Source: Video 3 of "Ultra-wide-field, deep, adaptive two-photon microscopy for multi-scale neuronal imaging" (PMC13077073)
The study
The authors build a two-photon microscope with a very large field of view (8 mm across), adaptive optics and large-area detectors, and test it on brain structure and neuronal activity in living mice.

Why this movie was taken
It is part of the calcium imaging tests in awake, head-fixed mice free to move in an air-floating chamber. Cortical neurons express GCaMP6s under the Thy1 promoter (shown in grey, brighter when calcium rises). One continuous strip of left-hemisphere cortex, about 2 × 7 mm, is seen through a curved cranial window at about 259 µm depth (layers 2/3). Acquisition was 6.36 Hz at 700 × 2450 pixels; the full session lasted 1 hour, with laser power deliberately raised to 300 mW. The movie is a single downscaled panel, roughly 6 µm per pixel, with no printed clock or scale bar. Which part of the session is shown, and the playback speed, are not stated.

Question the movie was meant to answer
Can neuronal calcium signals be followed across so large a continuous field, and how does the tissue look under this laser power?

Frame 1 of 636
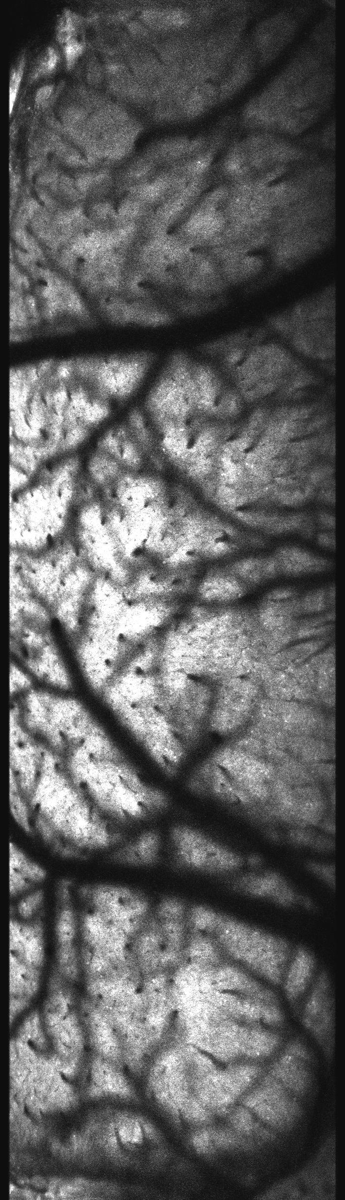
Pyramidal neurons in layers 2/3 of an awake mouse's cortex carry GCaMP6s, so their firing can be read as light. Spikes open voltage-gated calcium channels, calcium binds the sensor's calmodulin domain, and fluorescence rises within a few hundred milliseconds. From other work, it then fades over about a second or more as pumps clear the calcium, so bursts show better than single spikes. Around the cell bodies lies neuropil, the labelled dendrites and axons, which pools the activity of many cells.

Blood supplies this tissue and carries away heat. Large pial vessels lie above the imaged plane, and their haemoglobin and scattering probably cast the broad, branching shadows; the small dark spots between them are probably penetrating arterioles and ascending venules, which lack sensor.

The experiment asks whether neurons can be followed together across this millimetres-long strip, and whether the tissue tolerates 300 mW, since absorbed infrared light can warm cortex and alter firing.

For now the neuropil gives a continuous glow, with few cell bodies standing out; a soma spans only two or three pixels here. The brighter central patches may reflect expression, depth or illumination, so one frame cannot show who is active. The vessel pattern looks intact, without obvious lesions, but subtler heating effects would not show here.

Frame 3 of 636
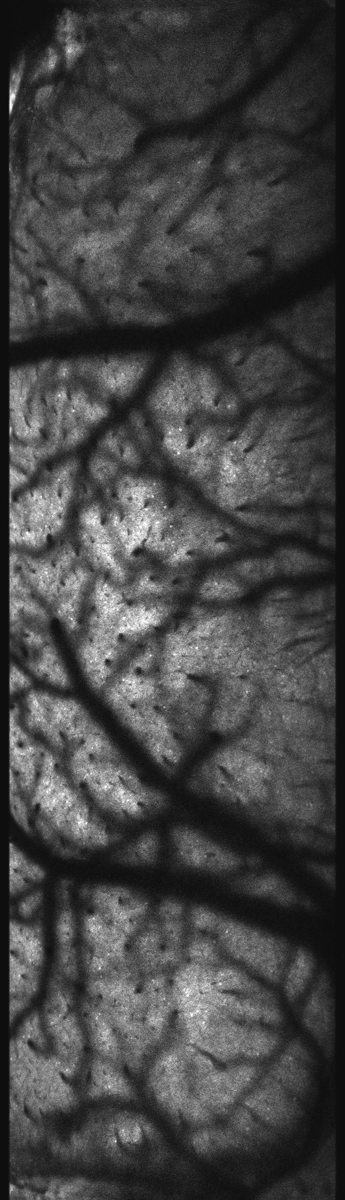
Individual layer 2/3 neurons now stand out: scattered bright points about the size of a soma appear between the vessel shadows, most clearly in the central cortex. Some of these pyramidal cells probably hold raised calcium from recent spikes, but a cell with strong resting GCaMP6s would look the same until it is seen to brighten and fade. The earlier scarcity of cell bodies was at least partly because the glow there was near saturation and hid them.

The glow drops across nearly the whole strip. A synchronous fall in cortical activity could lower neuropil calcium this widely, as happens with arousal or movement in other recordings. However, the bright tissue at the window's edge also dims, and GCaMP6s usually fades slowly, so if these frames are consecutive acquisitions, a change in excitation or display scaling is more likely. Vessels keep their positions and widths, so tissue movement or dilation does not explain the dimming.

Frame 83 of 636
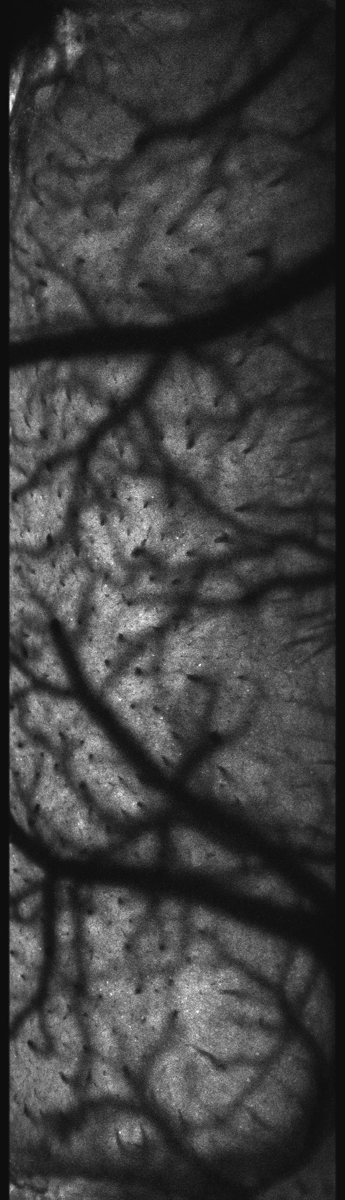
Layer 2/3 neurons here are firing in changing groups. The soma-sized points in central cortex fade into a lull, come back in large numbers with an abrupt surge, persist through a long uneven plateau, thin in a second short lull, return once more and have now thinned again, with a few bright cells in new places. This settles a doubt in the earlier note: at least some of those points were active neurons with transiently raised calcium, not just cells with strong resting GCaMP6s.

The central neuropil follows the same course, gaining about half in the first surge and somewhat less in the second. Cortex toward the curved vessel loop rises and falls with it by a smaller amount, while tissue at the window's edge and beyond the large transverse vessel changes little, so a uniform change in laser power or display fits this swing poorly. Many local cells and their inputs probably become more and less active together, as happens with shifts in arousal or movement in other awake-mouse recordings (PMC11136495); behaviour is not shown here.

Vessels keep their positions and approximate widths, so large tissue shifts or dilation do not explain it. No lesion appears, though mild warming would be invisible.

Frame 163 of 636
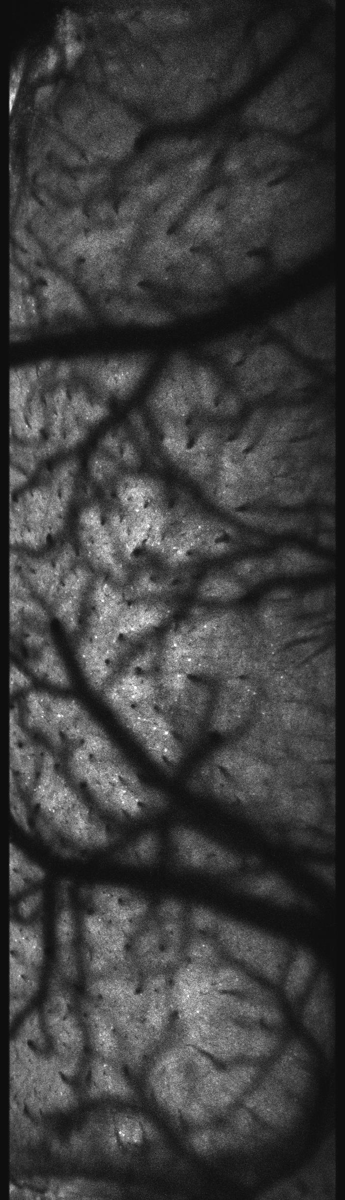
Central layer 2/3 cortex goes through several more surges of activity. Soon after the last note, neuropil brightens and soma-sized points multiply; both then subside and rise again repeatedly, with short quiet stretches between peaks and, in the later part, a long uneven plateau. The repeats support shared waxing and waning of local firing, probably driven by common thalamic, cortical or neuromodulatory input, though what the mouse is doing is not shown.

Just before the current frame, as the central neuropil falls, many neurons light up together across the centre and also beyond the large transverse vessel, with neuropil in that outer territory briefly brighter. By now the outer burst has faded, but many central cell bodies stay bright in dim neuropil, including a local cluster beside a branching vessel. Cell bodies and neuropil are therefore not simply scaling together. Neuropil pools signals from many dendrites and axons, whereas each soma reports its own spikes, and calcium often clears more slowly from a soma than from thin processes.

Tissue at the window's edge dims during this burst, so a slight change of focus there could contribute, but the stable vessel pattern argues against large movement. No lasting dimming or visible lesion has developed.

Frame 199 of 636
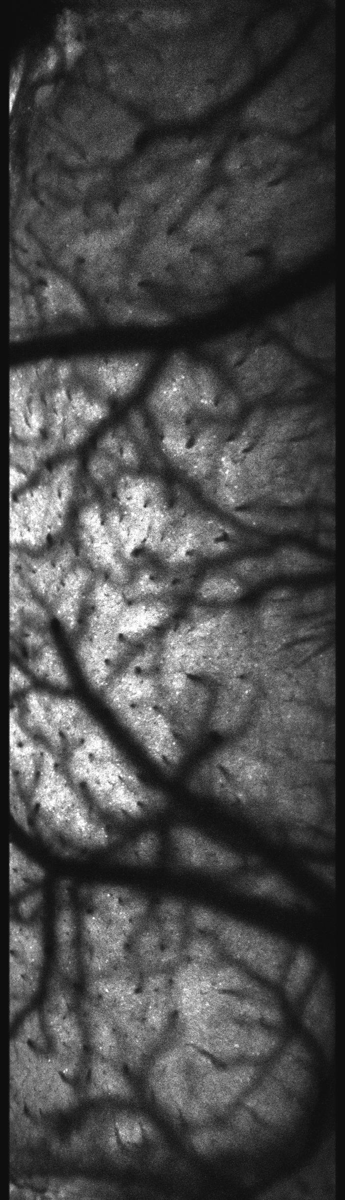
Central layer 2/3 cortex runs through two modest cycles of activity, then enters a much stronger surge. The cell bodies that were bright in dim neuropil linger briefly, and many are lit again when the neuropil flares; both then drop into a short lull. A second, larger rise of neuropil and scattered neurons follows and subsides, leaving only a few bright cells before the patch goes quiet. By the current frame the neuropil has brightened steeply, by nearly half over its lull level, with many small points lit within it.

This last rise is strongest in central cortex toward one long side of the strip. Cortex toward the curved loop rises too, but only by about an eighth, and the territory beyond the large transverse vessel and the window's edge do not brighten. That pattern favours a regional rise in synaptic input and firing over a uniform laser or display change, though a regional change in light delivery or blood absorption could contribute. Dendrites and axons probably supply much of the glow, yet more cells are lit now than at any earlier lull, so local neurons are firing as well.

Vessels hold their positions and no lesion appears. If these surges are neuronal, the tissue is still responding under 300 mW, though mild heating effects on firing cannot be excluded.

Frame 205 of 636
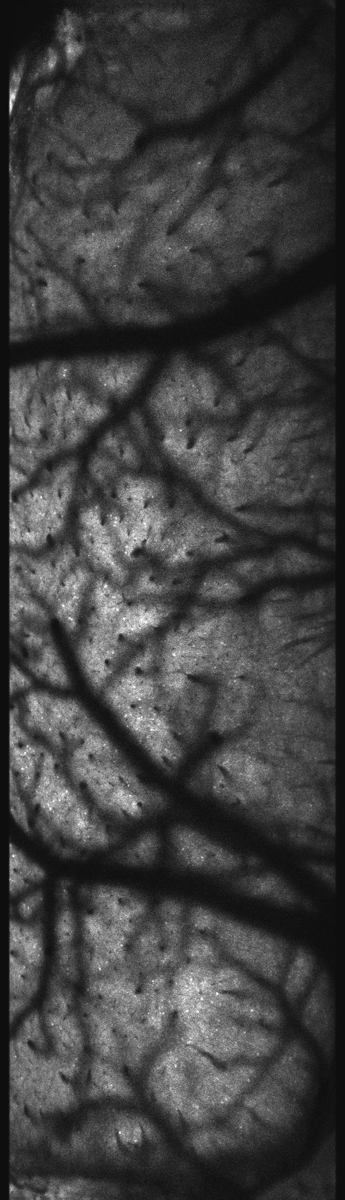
The surge in central layer 2/3 cortex is subsiding, while cortex beyond the large lower vessels, toward the curved vessel loop, hardly changes in overall brightness and keeps many lit cells. Central neuropil falls step by step by about a quarter, most clearly on the side where the surge was strongest. A uniform drop in laser power or display gain would dim every region in proportion, so the decline is regional. It probably reflects waning shared input to the centre; whether the loop region follows its own input or simply lags is not resolved.

As the neuropil dims, soma-sized points remain visible beside the oblique central vessel, and some brighten or fade individually, but overall they become fewer. A dimmer background would make cells easier to see, so their calcium is falling too. Local firing probably continues in some cells as synaptic input wanes; slow calcium clearance and GCaMP6s decay could also keep somata bright after their spikes.

Vessels show no obvious shift or dilation. The bright neuropil therefore looks reversible, rather than a lasting calcium overload or visible laser injury.

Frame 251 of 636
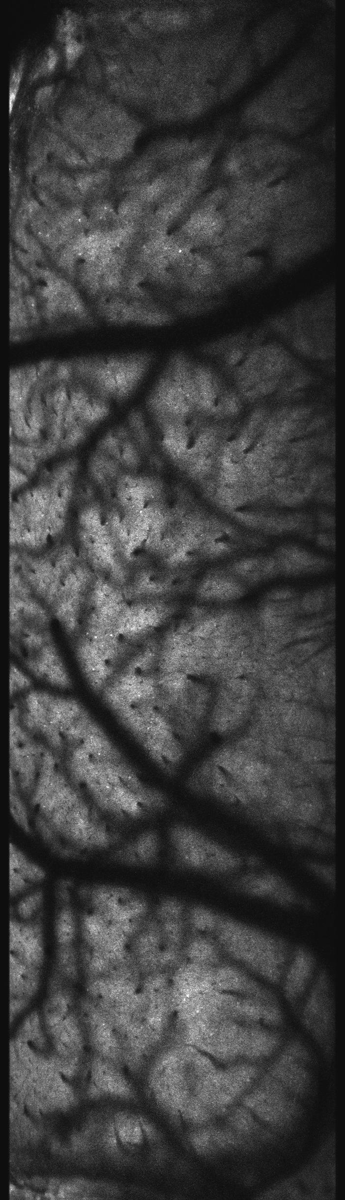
Central layer 2/3 cortex completes another full cycle: it finishes quieting, rests in a short lull, surges again and relaxes. Neuropil brightens abruptly, most strongly on the same side as before, holds an uneven plateau and then steps down to about its earlier quiet level. The plateau outlasts what a single brief burst would leave in GCaMP6s, so shared synaptic input is probably renewed through it before waning. The recurrence in one territory probably reflects common regional input, though its source is not shown.

The surge reaches beyond the centre: cortex toward the curved loop brightens as well, and many cells light up there at mid-plateau. Around that time the tissue is displaced by a few micrometres, so the mouse may have moved, which would fit an arousal or movement link. The pattern of lit cells keeps changing, some points near the branching vessels disappearing while others appear elsewhere. Lingering calcium alone would not light new cells.

By now most central points are gone, and the territory beyond the large transverse vessel has become active instead: its neuropil rises by about a sixth and a scatter of cells lights up. Vessels look unchanged, and the tissue has again returned from a surge without visible injury.

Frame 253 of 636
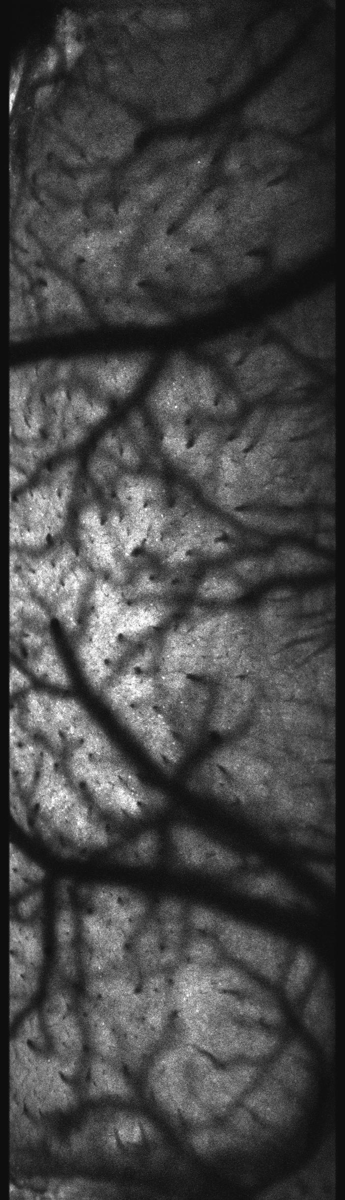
Central layer 2/3 cortex enters another surge almost as soon as it has quieted. Its neuropil brightens by over a third between these two closely spaced frames, again most strongly along the same long side, while cortex beyond the large transverse vessel, just active, dims by about a tenth and most of its bright cells fade. Cortex toward the curved loop brightens slightly. That contrast again favours regional synaptic input, probably shared thalamic, cortical or neuromodulatory drive, over a uniform laser change.

Individual neurons do not all follow the surge. Three bright points near the tip of the oblique vessel disappear as the neuropil around them rises, while many small points appear at other sites. Brighter background can mask somata, but these cells probably also lost calcium, so different neurons seem to contribute.

The speed fits GCaMP6s. If frames were acquired one after another, these two are about 0.3 s apart, and in Thy1-GCaMP6s mice cells lose half their signal in roughly 0.4 to 0.65 s on average, with wide spread (PMC4177405), so a marked fade in this time is plausible without skipped frames. Vessels are unchanged.

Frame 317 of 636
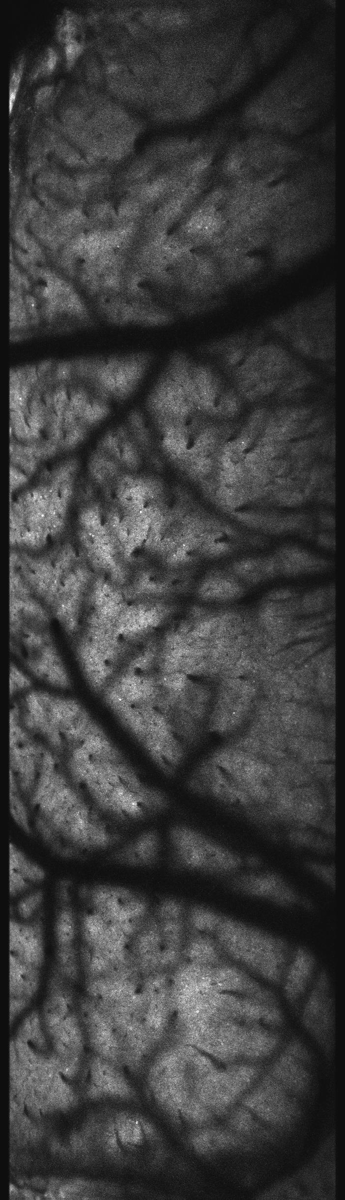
Central layer 2/3 cortex keeps its surge going through much of this interval, waxing and waning without reaching its quiet level, then dips sharply, flares again in the same territory, and finally falls to its dimmest state of this interval. The long unsteady phase outlasts single GCaMP6s transients, so synaptic input and firing are probably renewed repeatedly; both falls that end the two phases are quick, as if shared drive was withdrawn each time.

Throughout, scattered neurons light up and fade on different schedules. Around the tip of the oblique vessel, where three cells disappeared earlier, points come and go through the dip and then multiply as the neuropil flares, so local cells join that flare rather than being lost in it. Whether these are the same cells is uncertain at this resolution.

Cortex toward the curved loop brightens and dims in step with the centre by a smaller amount, and for a time during the long phase it carries many lit cells of its own. The territory beyond the large transverse vessel stays nearly level, with one brief scatter of bright cells, again favouring regional activity over a uniform laser change. Vessels look unchanged, with no visible injury; the final dimness could still be a quiet phase rather than lasting loss of signal.

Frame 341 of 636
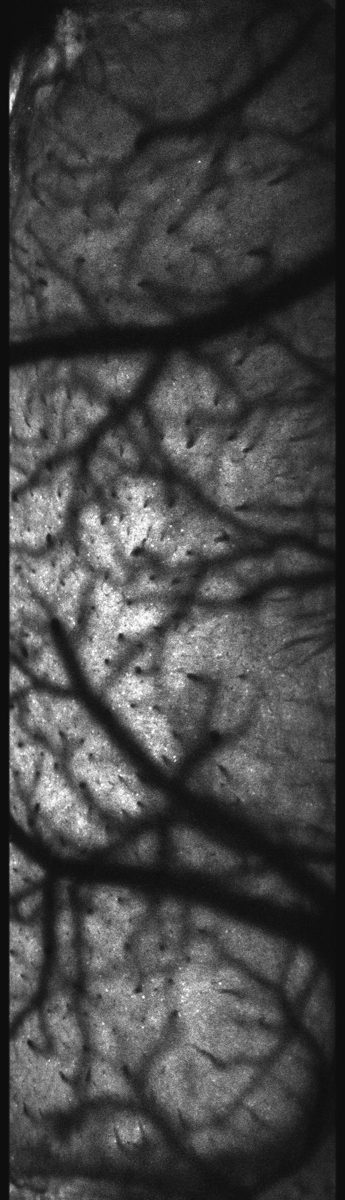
Central layer 2/3 cortex stays quiet for most of this interval, then surges again, so the dimness in the last note was a reversible lull rather than lasting loss of signal. During the lull, a few neurons brighten and fade beside the oblique vessel while the neuropil barely changes: sparse firing continues without strong shared drive. Meanwhile cells beyond the large transverse vessel light up in scattered groups, with a brief small rise in neuropil there, so the outer territory is active while the centre rests.

A modest number of central somata light up as the central neuropil begins to rise, and many more follow in the steep part, on both sides of the oblique vessel. Early recruits may respond to the growing input or help amplify it through local excitatory connections, but this sampling cannot separate the two.

The surge again favours the same long side. Cells also brighten toward the curved vessel loop, and neuropil there rises by about an eighth, so that region takes part at lower strength. Cortex beyond the large transverse vessel instead dims by nearly a tenth, which a uniform laser change would not produce. Vessels look unchanged.

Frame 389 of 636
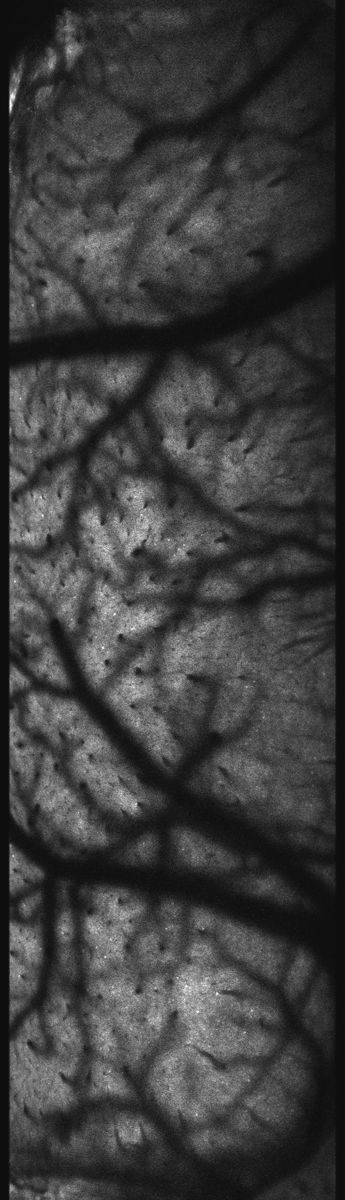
Central layer 2/3 cortex drops quickly out of its surge, rebounds, and stays active through most of the interval before quieting again. The rebound starts at an intermediate level and climbs at times to nearly the brightness of the surge it followed, so activity does not simply switch between quiet and full surge: shared synaptic input and local firing probably vary in strength and are repeatedly renewed. Brief dips could fall between the sampled moments.

Neurons along the oblique vessel change with this cycle. The group bright near its lower end at the surge largely disappears in the lull; other points then appear farther from the vessel, and at the rebound's brighter moments points are about as numerous across the centre as in the surge. Some cells may be recruited again, though identity is uncertain at this resolution. Most have faded by now.

Cortex toward the curved loop follows the same course in milder form: it dims in the lull, brightens in the rebound with many lit cells, and dims again as the centre quiets. The two regions probably share part of their drive. Vessels look unchanged, and the renewed activity after the first drop argues against lasting loss of function under this laser power.

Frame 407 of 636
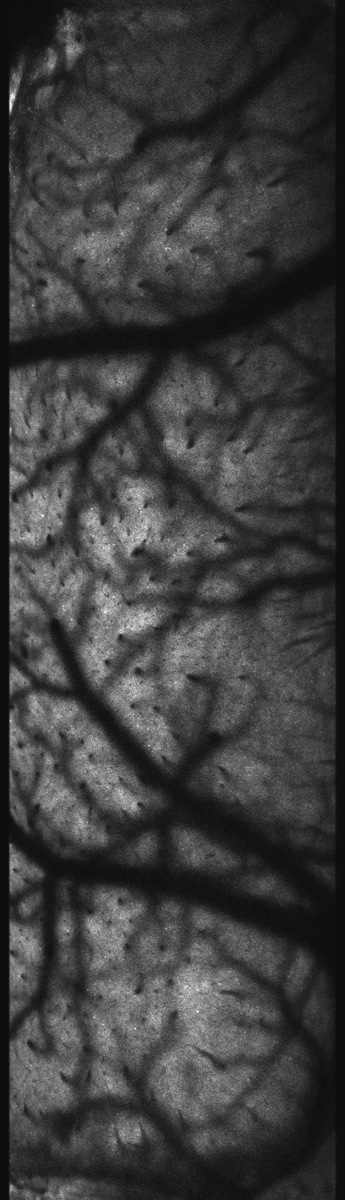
Activity now shifts to layer 2/3 neurons beyond the large transverse vessel, toward the window's edge, while central cortex stays fairly quiet. A few cells light up first near that vessel, then more across the area, then a cluster in and beside its brightest patch. Most soon fade together, and after a lull a smaller set brightens, some close to the earlier cluster but mostly not at the same points. This staggered turnover suggests that overlapping local groups are recruited by separate bouts of input, though matching individual cells is uncertain here.

The local neuropil rises and falls only modestly with these cells, so relatively sparse firing probably dominates. Earlier notes found this territory changing less than central cortex; it is nonetheless responsive, on a partly independent schedule.

One point near the strip's margin stays bright throughout, which fits high resting GCaMP6s or sustained firing. Vessels remain unchanged, making a large focal shift unlikely, and no injury is visible.

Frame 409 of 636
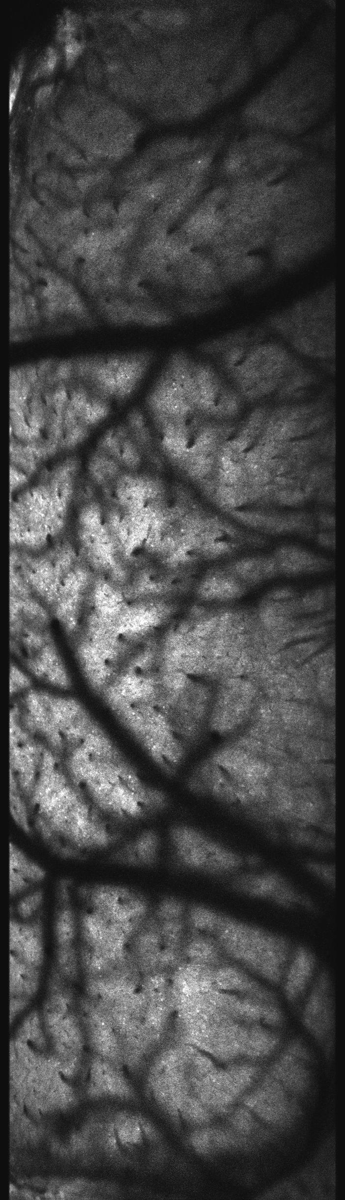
Central layer 2/3 cortex swings back into a surge, while the territory beyond the large transverse vessel, active in the last note, quiets. Between these two closely spaced frames central neuropil brightens by about a third, again most strongly along the same long side, while the outer neuropil dims by nearly a tenth and its scattered bright cells largely fade. This repeats the opposed change seen at some earlier surge onsets, so the two areas may tend to alternate, perhaps through competing inputs or a shift in brain state. A few examples cannot establish that, and a uniform laser change would not produce it. Cortex toward the curved loop, by contrast, brightens with the centre.

Much of the added light is diffuse, which fits a sudden shared rise in dendritic and axonal calcium. Local neurons join at once: soma-sized points go from very few to about a hundred across the centre, including several near the oblique vessel's tip, while a bright one farther away is lost or masked. Vessels are unchanged, so large movement is unlikely.

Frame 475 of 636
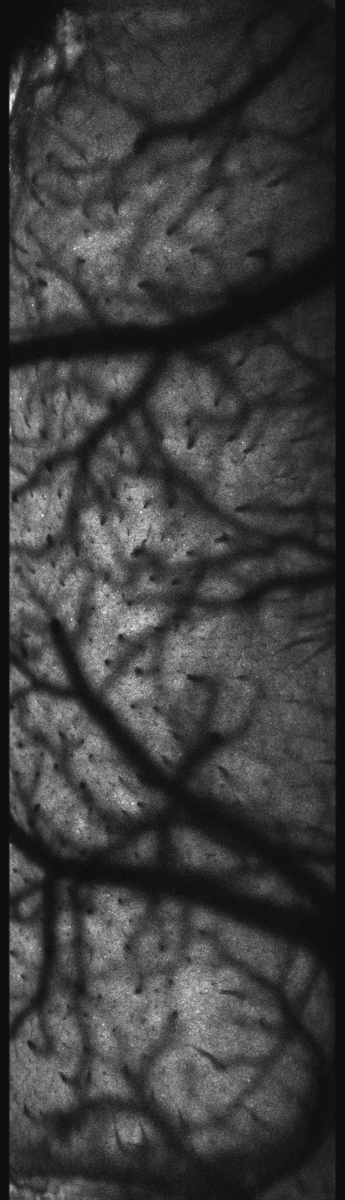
Central layer 2/3 cortex sustains its surge with widespread cell firing, then winds down unevenly. Many neurons were already lit at the onset, and they stay numerous on both sides of the oblique vessel while the neuropil is bright, so shared input and local firing appear to rise together at this sampling.

The active set keeps changing: cells beside the vessel's lower end fade as others stand out across it, and few sites lit early are still lit some frames later. Neuropil dips and partly recovers twice, and each recovery brings cells back. In the second, a dense group lights up along the lower part of the oblique vessel just before the glow falls away, so this bout includes clear local spiking as well as any contribution from incoming axons or from dendrites of deeper cells, which Thy1 lines label strongly (PMC4177405).

By now central cortex is dim and nearly free of bright cells, and cortex toward the curved loop has dimmed with it. Neuropil beyond the large transverse vessel is brighter than at the surge, with cells lighting up there, another instance of the opposed pattern. Vessels look unchanged, without visible injury.

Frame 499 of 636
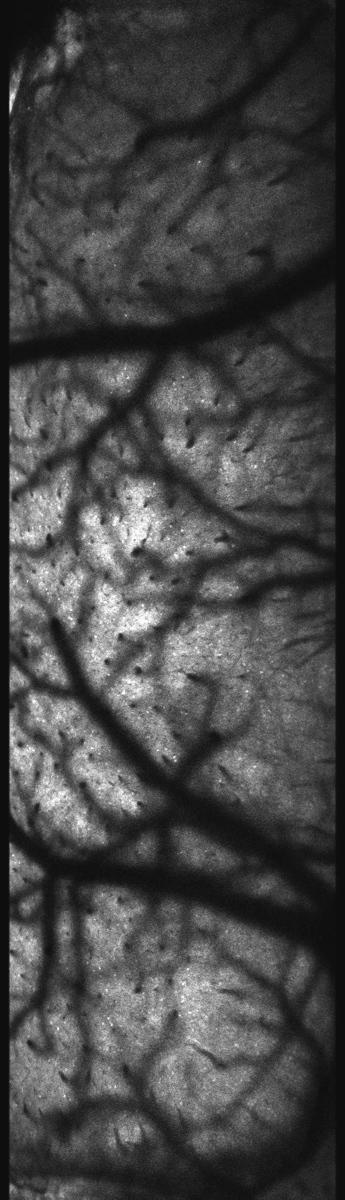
Central layer 2/3 cortex stays in a long lull, then surges abruptly, with many neurons and the neuropil brightening together. Through the lull the central neuropil barely changes and only a few soma-sized points are lit. Several of these, including one near the oblique vessel's tip, recur at the same sites, which fits high resting GCaMP6s or repeated spiking in a few cells.

Early in that lull the territory beyond the large transverse vessel has a bout of its own: dozens of cells light up, its neuropil stays raised, and both then fall away within a few frames, well before the centre moves. Its end is therefore not caused by the central surge.

Within the last four frames, central neuropil brightens by over a third along the usual long side and somata appear on both sides of the oblique vessel. Shared input probably recruits local firing quickly, although a brief lead of one over the other could fall between the sampled moments. Points also multiply toward the curved vessel loop and its neuropil rises by about a fifth, so recruitment reaches beyond the central territory. Vessels are unchanged, and such a vigorous response argues against gross loss of function under this laser power.

